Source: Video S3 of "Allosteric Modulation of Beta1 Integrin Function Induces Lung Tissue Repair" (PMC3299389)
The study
The authors grow human lung fibroblasts (CCD-8Lu) overlaid with NCI-H441 lung epithelial cells, injure them with porcine pancreatic elastase, and test what antibodies against beta1 integrin do.

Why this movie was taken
It is one of a set of three: control, elastase, and elastase (0.6 U/mL) plus the anti-beta1 integrin antibody JB1a (1 µg/mL), this one. Live confocal imaging, x10 lens, under 2-10% cyclic stretch at 1 Hz. Blue: labelled G-actin loaded into cells, used to follow F-actin formation. Red: PhiPhiLux, caspase 3/7 activation. Green: dye for cell tracking (Sytox green in the legend, Syto 16 in the methods). Single panel. Images were taken every 1 min for up to 6 h, but this compressed file has only 11 frames; their spacing is not stated. The printed clock and scale bar are not reliably legible.

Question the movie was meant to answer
In cultures given elastase and JB1a, do the actin and caspase signals change over time, and where?

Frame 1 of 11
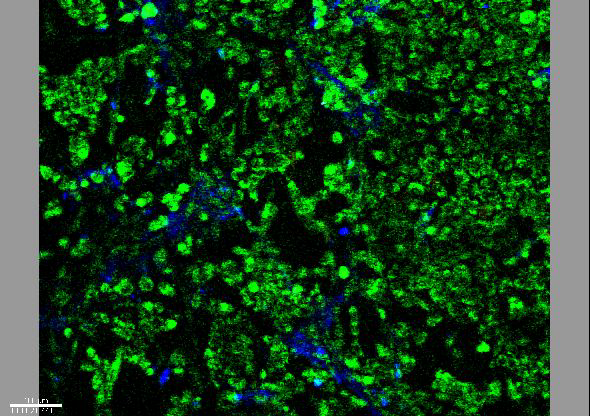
This culture models the alveolar wall: lung fibroblasts maintain a matrix beneath NCI-H441 epithelial cells, and cyclic stretch stands in for breathing. In adherent cells generally, β1 integrins grip matrix outside and connect through talin and vinculin to F-actin inside, so the cell can bear load and receive survival signals. Elastase cuts elastin and other matrix proteins; lost anchorage can collapse tension and activate caspases 3/7. JB1a binds β1 integrin, so the movie, if it is the treatment assigned, asks whether engaging that receptor alters actin assembly or death in injured tissue.

At the start, the cells form an uneven layer, with tracking dye filling crowded, rounded clusters, probably epithelial, that are denser on one side and broken by cell-poor gaps on the other. Those gaps could be elastase damage or simply patchy seeding. A few compact, very bright cells may be rounded or condensed, but dye brightness alone does not establish death. Labelled actin lies in scattered elongated tracts and one mesh-like patch between clusters, perhaps along fibroblasts. Because loading may be uneven and monomers also fluoresce, unlabelled cells need not lack F-actin. PhiPhiLux is barely above background, giving no clear sign of widespread caspase activity yet.

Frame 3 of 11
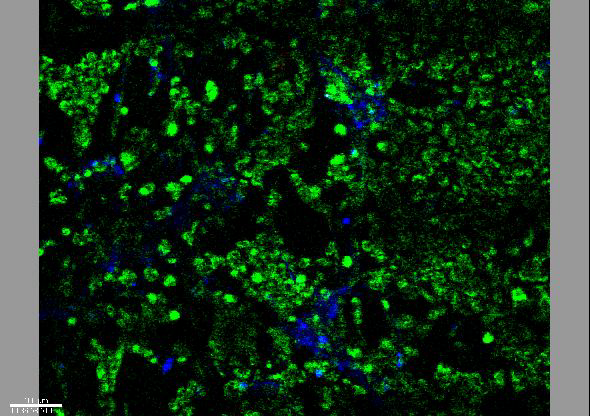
The layer is mostly holding its arrangement: the same bright cells and actin-rich cells keep their neighbours, and the whole sheet shifts together, as expected of a stretched substrate rather than migration. The clearest local change is at the central gap. There a short hooked chain of epithelial-like cells had tied a bright cell to the edge of the mesh-like actin patch. The hook is now gone and the bright cell is dim, leaving a faint strand in line with the lower cluster. Cells along the gap's upper border stay sharp, so the lost link could be real detachment on elastase-weakened matrix. Tracking dye also fades across the denser side, however, so a tilt in focus could explain the dimming, and the bright cell itself need not be lost.

Labelled actin changes in opposite directions by place. It weakens in the mesh-like patch beside the gap and strengthens beside the upper cluster, with a thin fibre now clearer in the lower one. That could be local filament turnover as load is redistributed, but not a layer-wide gain or loss of F-actin. PhiPhiLux stays near background, so any cell loss here shows no accompanying caspase 3/7 rise.

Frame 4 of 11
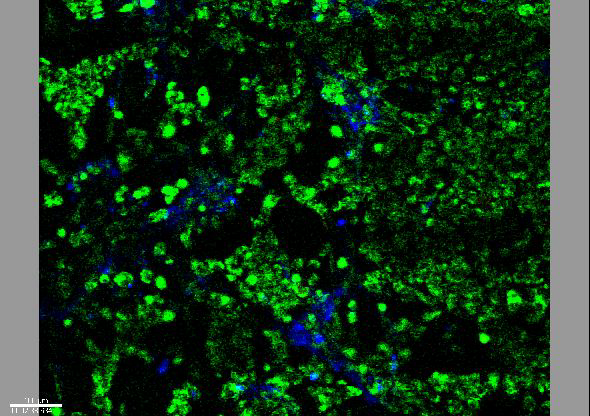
The cells bordering the central gap are still attached, but one of their connections has changed. The bright cell at the tip of the strand is back, with fainter cells leading from it toward the lower cluster, so it had probably slipped out of the focal plane and was not lost. The hook that joined it to the actin patch at the start does not return with it, although that patch is sharp again. This suggests a real break: the strand has let go of the actin-rich cell and stays with the epithelial cluster below, as would happen if cell–cell cohesion outlasted grip on that neighbour or its matrix.

Labelled actin recovers in the mesh-like patch, where nearby cells brighten in the tracking dye too. That shared change argues for focus over new polymerisation, and weakens my load-redistribution reading. The thin fibre in the lower cluster fades, while the actin tract below it shows more strongly toward its far end; real filament assembly there is possible but needs to persist. PhiPhiLux shows one tiny weak spot in the upper-central cluster, already faintly there in frames 1 and 3; the layer as a whole shows no clear caspase 3/7 response.

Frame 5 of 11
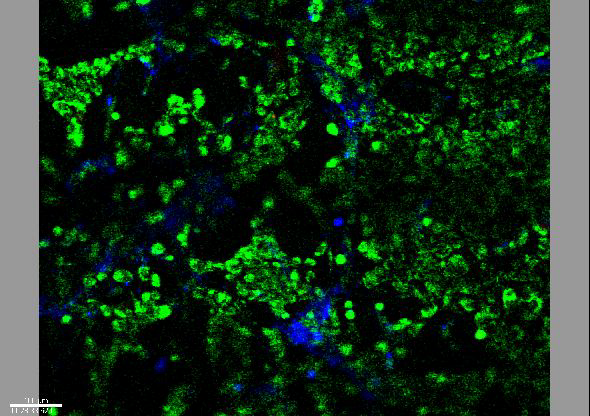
On the sparser side the epithelial-like cells are pulling away from open ground. In the upper part of the layer, loosely scattered cells give way to compact clusters and a bordering cord, and the space between them empties: the cell-free share of that patch rises from about a third to more than half. These clusters are sharply focused, so lost focus is an unlikely cause; cells either draw together or leave, and the frames do not separate the two. Focus does still vary elsewhere: the strand beside the central gap and the mesh-like actin patch blur together with their dye-labelled neighbours.

Labelled actin beside the upper cluster now resolves into a continuous slender tract, probably a fibroblast process, but sharper focus there could reveal it without new polymerisation. In the tract below the lower cluster, the near end becomes distinctly brighter, while the far end dims along with the cells around it, so its loss need not mean disassembly. The PhiPhiLux spot in the upper-central cluster is now at its strongest, with a weak diffuse patch nearby. It could be an isolated caspase-active cell or fragment, but it is too small to indicate spreading apoptosis.

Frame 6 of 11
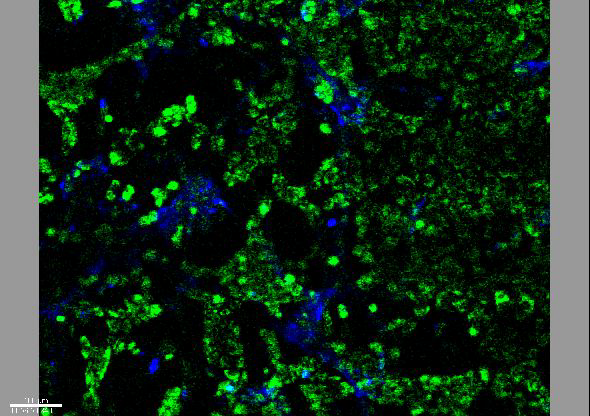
Epithelial-like cells keep withdrawing from the spaces around the strand. The opening on its far side from the actin patch is little changed and empty whichever depth is sampled, so it is probably a real break. Between the strand and the mesh-like actin patch a second opening has now cleared, even though both are sharp, leaving the strand standing between two holes with its bright tip cell. Below the lower cluster, loosely packed cells resolve into separate cords with an emerging space between them. The upper-left cluster blurs meanwhile, as expected if the stretched culture tilts through focus.

Labelled actin recovers in the mesh-like patch and at the far end of the lower tract, both strong in frame 4 and weak in frame 5, in step with the strand. Such distant sites changing together and reversibly favours resampling of existing actin over local assembly, though the mesh now covers more area than in frame 4. Beside the upper cluster, actin looks broader but loses its lower extension. The PhiPhiLux spot fades to a trace and the diffuse patch near it disappears, so the small caspase 3/7 signal is not sustained.

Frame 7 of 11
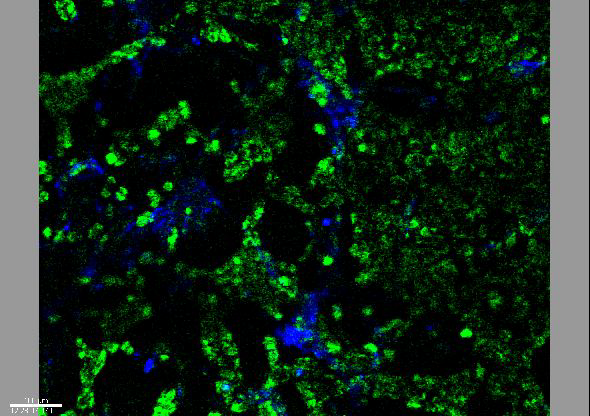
The strand keeps its tip cell and its link to the lower cluster, and the openings on either side of it hold their size. The change is below that cluster, where the space between the hanging cords of cells opens further: about two-thirds of it is now cell-free, against less than half before. The cords themselves stay continuous, so epithelial-like cells are probably holding to one another while the ground between them empties. A thin actin fibre running from the strand into the cluster is visible again, more clearly than before, so it is probably a lasting process that the focal plane catches only at times.

Labelled actin no longer varies as one. The mesh-like patch dims into fine streaks although several dye-labelled neighbours stay bright, which weakens my argument that focus alone links it to the strand. The lower tract becomes a brighter, more compact mass at its near end while its upper arm and far end weaken. Local actin gathering or contraction is possible, but neighbouring cells also change in sharpness, so it must persist to count. PhiPhiLux remains near background, with no caspase 3/7 rise beside these actin changes.

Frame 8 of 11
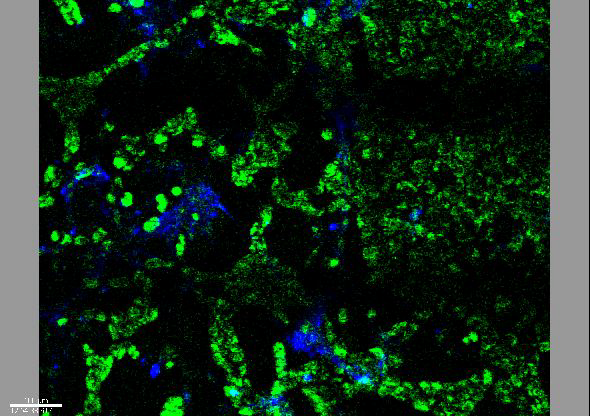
The cells around the central gap remain attached. Those along its upper border now resolve into a continuous cord, and the strand keeps its tip cell, so the opening still looks like a stable break rather than one widening or closing.

Labelled actin strengthens again in the mesh-like patch, and a tapered spike at its edge, faint before, becomes clear. This is probably a fibroblast process under tension. Neighbouring dye-labelled cells sharpen too, so new polymerisation is not needed to explain it. The lower tract keeps the bright mass at its near end, only slightly dimmer, so the gathering I noted there has lasted a second frame. Its far arm reappears with a bright end, at a somewhat shallower angle than before, among the cords of cells it runs through.

Beside the upper cluster, most actin and its dye-labelled cells fade together within a dark band that crosses the dense layer. Losing both labels across unrelated cells suggests that region left focus, though detachment cannot be excluded until they return. PhiPhiLux shows no clear caspase 3/7 rise, including beside that band.

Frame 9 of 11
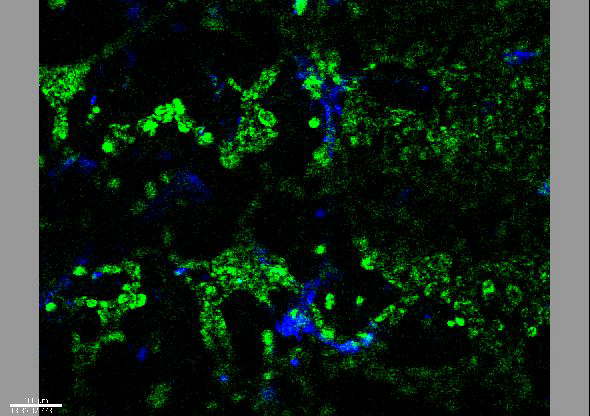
The actin-rich cells are changing shape, not just focus. The far arm of the lower tract has swung roughly 10 degrees toward a pair of rounded cells above it, bending into an arc, and cells once scattered along it now line that arc in a cord leading toward the dense layer. The rounded pair and other close neighbours hold their places, so flexing of the membrane would not produce this. A fibroblast pulling attached cells together is a likely cause. The near-end mass stays bright, so the gathering there persists.

The cells beside the upper cluster did not detach: they return with the actin tract. The tract, however, now runs as a narrower column along the edge of the dense layer, where in frame 7 it was broader and more oblique. The lower central cluster, dim before, resolves into a continuous sheet with cords still hanging from it, while the gap strand and the mesh-like actin patch blur with their neighbours. Sharp and blurred bands have largely exchanged places, which fits the stretched membrane probably moving through focus during each line-by-line scan. PhiPhiLux remains near background, even where cells are sharply focused.

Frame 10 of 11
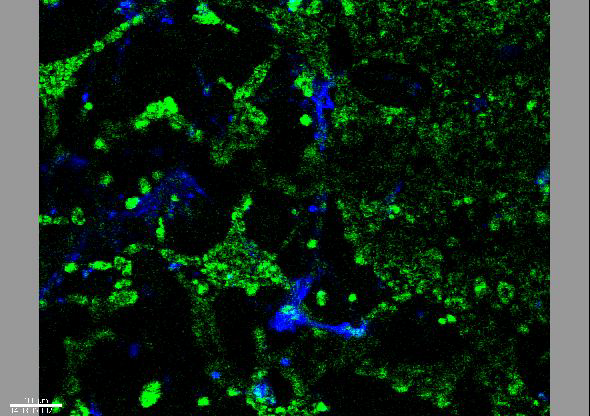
The lower actin arm keeps swinging, by roughly another 10 degrees, and straightens from an arc into a taut-looking bar ending in a bright knob. Its length changes little, so it is pivoting or being pulled sideways more than shortening. The cells drawn along it now continue as a thin cord from its end to the dense layer, as if the arm and cord form one line of tension. The rounded cells beside it keep their spacing, so uneven motion during the scan is an unlikely explanation. The tract's upper arm and the narrow column beside the upper cluster also brighten, which could be actin concentrating within them or better focus.

The cells around the central gap remain attached. The strand returns with its tip cell still joined to the lower cluster, and the cluster keeps its broad sheet, so these cells have held through another loss of focus. Labelled actin brightens in the mesh-like patch, but small cells there sharpen too, so this is probably a spread fibroblast coming back into view. PhiPhiLux remains near background, with no caspase 3/7 rise where the actin signal is strongest.

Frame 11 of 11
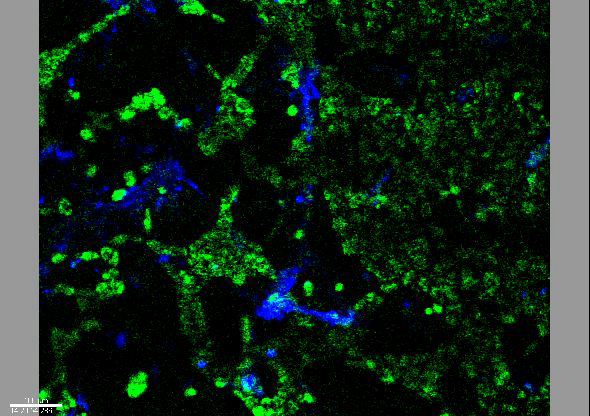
The co-culture ends this interval still anchored: epithelial-like cells and actin-labelled cells shift together and keep their spacing, so this is carriage by the substrate rather than migration. The strand stays joined to its cluster, and the gap neither closes nor widens.

Labelled actin mostly holds its new layout. The mesh-like patch brightens and regains its tapered spike, last clear in frame 8, supporting a persistent, probably fibroblast, process. The lower tract keeps its near-end mass and both arms. Its far arm, which had been swinging, has nearly stopped turning and is no shorter, so it may have reached a new balance of tension with the cord at its end.

PhiPhiLux remains near background. Across the movie, focus makes the actin signal flicker, but beneath that it gathers into compact, brighter structures that last. The only candidate caspase signals are a small spot and a weak patch among the upper cells, gone since frame 6. That would fit cells retaining adhesion and survival signalling if JB1a was present, but one culture, with an uncertain treatment and time scale, cannot show protection.

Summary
Fibroblasts normally lay down matrix, epithelial cells grip it through integrins, and actin linked to those adhesions carries load during stretch. From frame 1 to frame 11 (the damaged clock, read tentatively, suggests about four hours), the culture drifts as one sheet and keeps recognisable neighbours but reorganises.

Focus changes explain much of the flicker, but not a steady trend. In frame 1 many epithelial-like cells are scattered or loosely packed. By frames 7–11 those on the sparser side form clusters and cords around cell-poor spaces: after drift is removed, the nearly unlabelled share of that side rises from about 5% to about 40–45%, against 2% to 18% on the dense side. Some fading of the dye may contribute. At the central gap, a strand loses its link to the mesh-like actin patch by frame 3 and a second opening clears beside it by frame 6; both openings then hold their size. Labelled actin ends in compact, bright structures.

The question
Partly answered. The actin signal changes by place more than in total: its average over the field is the same at the end as at the start, but the bright parts become brighter. Signal around the lower tract about doubles as it becomes a bright mass with two arms (frames 1 and 4 against 10 and 11). An oblique tract beside the upper cluster becomes a narrow column (frames 7 to 9–11). The mesh-like patch flickers with focus, but in its sharpest frames (8, 11) it is larger and brighter than in frames 1 and 4. Labelled monomer also fluoresces, so gathering of actin cannot be equated with new F-actin.

PhiPhiLux shows no sustained or spreading rise. One tiny spot in the upper-central cluster, present weakly from frame 1, peaks in frame 5 and fades to a trace in frame 6; a weak diffuse patch near it disappears too. In the companion movie that should be elastase alone, strong PhiPhiLux-positive cells appear by frame 3 and one persists to the end, so the probe can report there. The presumed control shows none. The elastase movie's labelled actin is also about twice as bright from its first frame. These contrasts fit JB1a limiting the response, but they rest on one field each, display settings may differ, and the treatment assignment is likely, not certain.

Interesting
First, epithelial-like cells pass from a loose layer to cords around holes, including a new hole below the central cluster (frames 6–11). H441 cells express E-cadherin [PMC5079558], so cell–cell cohesion may be overtaking matrix grip, or cells may be detaching. The control movie also opens holes and gathers actin into compact structures, so stretch or culture alone may do this without elastase or JB1a. Moderately sure; z-stacks with E-cadherin blockade and collected floating cells would separate these.

Second, the lower actin arm swings by roughly 35 degrees (frames 4 to 11, mostly 7 to 10) while nearby rounded cells stay put. It shortens little, and nearby cells are drawn into a cord with it. Fibroblasts may be pulling the clusters together, or realigning to stretch; ligament fibroblasts turn perpendicular to cyclic stretch within an hour [PMC2730820]. Confident of the turn, unsure of the cause; use a fibroblast marker, blebbistatin, unstretched cultures and a marked stretch axis.

Third, some very bright rounded cells, including one beside the central gap, persist from frame 1 to frame 11 without PhiPhiLux signal. Sytox green is used to count dead cells [PMC4073054], yet nearly every cell here takes the dye at the start, which fits Syto 16 better; the bright cells may then be rounded but alive. Low confidence; test with propidium iodide, annexin V and a staurosporine positive control.

